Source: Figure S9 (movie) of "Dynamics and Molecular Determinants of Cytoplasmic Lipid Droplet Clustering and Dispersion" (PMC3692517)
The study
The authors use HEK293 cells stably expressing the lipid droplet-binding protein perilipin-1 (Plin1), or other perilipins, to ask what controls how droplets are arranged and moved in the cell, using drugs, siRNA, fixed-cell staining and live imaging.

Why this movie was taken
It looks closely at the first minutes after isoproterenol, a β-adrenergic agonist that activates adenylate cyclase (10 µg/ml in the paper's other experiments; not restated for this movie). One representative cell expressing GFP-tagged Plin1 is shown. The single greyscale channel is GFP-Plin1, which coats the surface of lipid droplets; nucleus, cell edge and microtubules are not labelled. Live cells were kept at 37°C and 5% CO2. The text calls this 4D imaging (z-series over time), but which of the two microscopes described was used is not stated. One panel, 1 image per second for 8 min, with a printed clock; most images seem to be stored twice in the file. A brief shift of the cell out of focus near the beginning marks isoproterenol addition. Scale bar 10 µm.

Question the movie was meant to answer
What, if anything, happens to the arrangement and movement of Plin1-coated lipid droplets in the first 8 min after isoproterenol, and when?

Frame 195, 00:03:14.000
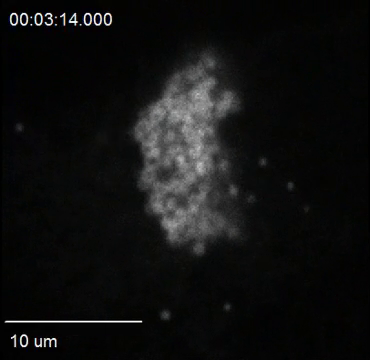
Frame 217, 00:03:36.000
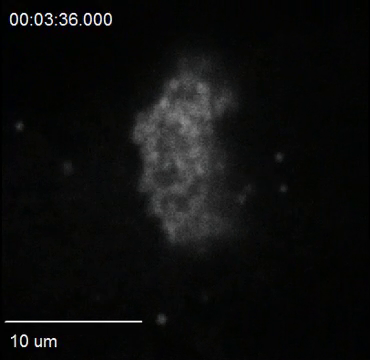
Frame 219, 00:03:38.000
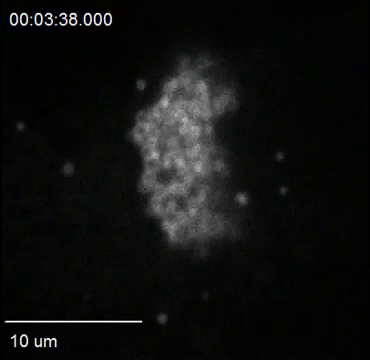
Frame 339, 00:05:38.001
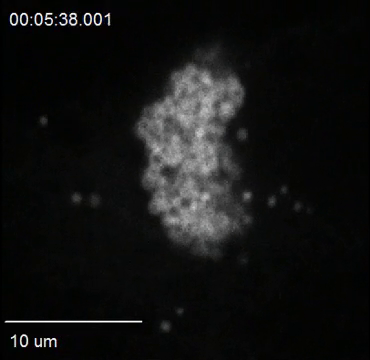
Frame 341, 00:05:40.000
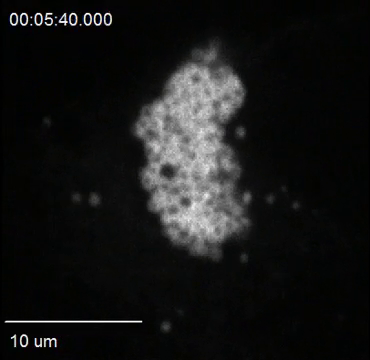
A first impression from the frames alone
Droplets separate at the cluster edge about 2-3 min after the probable drug addition, without a general rise in motility. The frames show 0-2 separate droplets within 4 µm of the cluster until about 174 s, mostly 3-5 at 200-260 s and mostly 5-9 after 286 s. Typical free-droplet steps stay at 0.1-0.16 µm per 2 s. This flank was sharp both before the drug, when it was nearly bare, and after 340 s, when it was populated, so focus alone is a poor explanation. In other work Plin1 phosphorylation takes minutes and dispersal takes hours. An early, local loosening of contacts, distinct from motor activation, would be a separate first step. That is inference, because nothing here reports cAMP, PKA or phosphorylation.

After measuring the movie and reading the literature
Fat droplets loosen from their cluster within minutes
In the one cell filmed, separate fat droplets build up beside a tight cluster from about two to three minutes after the likely addition of a hormone-like drug, an early loosening that the source paper already reports for this movie.

Droplets coated with perilipin-1 sit in one tight cluster until a β-adrenergic drug makes them scatter. The first reader saw single droplets separate from the edge two to three minutes after the probable addition, without faster movement, and proposed an early loosening distinct from motor activation.

The needed controls are missing: no vehicle movie at this speed, no z-stacks, no PKA signal, and no microtubule block in the first minutes. The claim rests on one cell, plus one cell in S4.

The accumulation is real. Separate droplets within 4 µm average 0.18 at 130-174 s, 2.3 at 174-218 s and 5.5-7.4 after 260 s, while the more distant count shows no trend. Four detection thresholds agree, and brightness-matched frames give 0.32 against 5.3 and 6.7. Three results weaken it. A plane seen before the drug already held two droplets. Central texture never matches closely after 218 s. Of 28 new near tracks, 17 begin at the edge but 11 appear away from it, and only 9 end at least 0.5 µm farther out. One droplet pops into the notch. Focus probably supplies some arrivals, not the whole trend. The change also reaches the opposite side.

Motility is less certain. Median steps stay at 0.11-0.18 µm per 2 s. Steps above 1 µm do not rise when links are limited to 1.6 µm, but at 218-286 s they reach 8.2% with a 4 µm limit, against 3.4% at 80-174 s. Either brief fast runs or wrong links would do this.

S4 repeats early separation, 9, 19 and 30 free spots at 0, 4 and 8 min, later falling back to 9. Vehicle panels stay tight.

The paper already reports it. For this movie it says the cluster stays virtually intact for 2.5 min, loosens, and then sheds droplets. Its Discussion and Figure 8 separate declustering from dispersion. S492 phosphorylation precedes dispersion, H89 nearly abolishes the 1 h response, and forskolin loosens clusters by 2.5 min. Nocodazole reduces but does not abolish the response, which fits loosening with a motor contribution. The premise of minutes for phosphorylation and hours for dispersal does not fit this system; the hours figure comes from elsewhere.

Drug-triggered declustering is about 75% likely as the main cause of the accumulation. Contact loss ahead of motors is untested here, about 40%. What is left beyond the paper is a set of numbers from one cell, so I score it low.

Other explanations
1. Focal-plane change alone, 0.15. For: focus drifts over about 130-217 s, the pre-drug plane had 2 droplets, 11 of 28 tracks appear away from the edge, texture match is imperfect. Against: brightness-matched rise, no trend in far count, persistence through two refocusings, edge reshaping seen in frames 231-291. It probably explains some single arrivals.
2. Motors pulling droplets out, 0.4 as a contributor (overlaps with the main explanation). For: nocodazole cuts the 1 h response from about 25 to about 8.5 objects per cell, a possible brief rise in fast steps, and the authors report early two-way movement. Against: median steps flat or falling; with nocodazole, isoproterenol still raises objects from about 3.7 to about 8.5, so some separation occurs despite microtubule disruption.
3. Disturbance from adding liquid, 0.1. For: the cell shifts at addition; no matched vehicle movie. Against: vehicle panels stay clustered, onset lags about 2 min.

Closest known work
Nearest: PMC3692517, the source (opened). Same movie, same 2.5 min timing, same loosening-before-movement model. Left as new: only per-frame counts and step sizes for one cell.
PMC3566132 (opened in passages): rapid phosphorylation of perilipin 1A PKA site 5 against dispersal said to need several hours; no early live declustering in the passages read.
PMC5342826 (opened in passages): PKA activation disperses perilipin-6-coated carotenoid droplets in fish pigment cells; a related response, other organelle, no single-droplet onset in the passages read.
PMC4274058 and PMC5678101 (not opened; search openings only): PKA effects on perilipin 1 partners and lipolysis.
Marcinkiewicz 2006 (not opened; reference seen): S492 directs fragmentation and dispersion.

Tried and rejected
Flank sharpness by gradient did not separate focal states. Texture matching found no identical plane after 218 s, so it is inconclusive. A first reading that long steps fall after the drug was withdrawn: it holds with a 1.6 µm linking limit but not with 2.5 or 4 µm at 218-286 s. A '20-fold' rise was dropped because the pre-drug plane already held 2 droplets. S7 was rejected as an onset test.

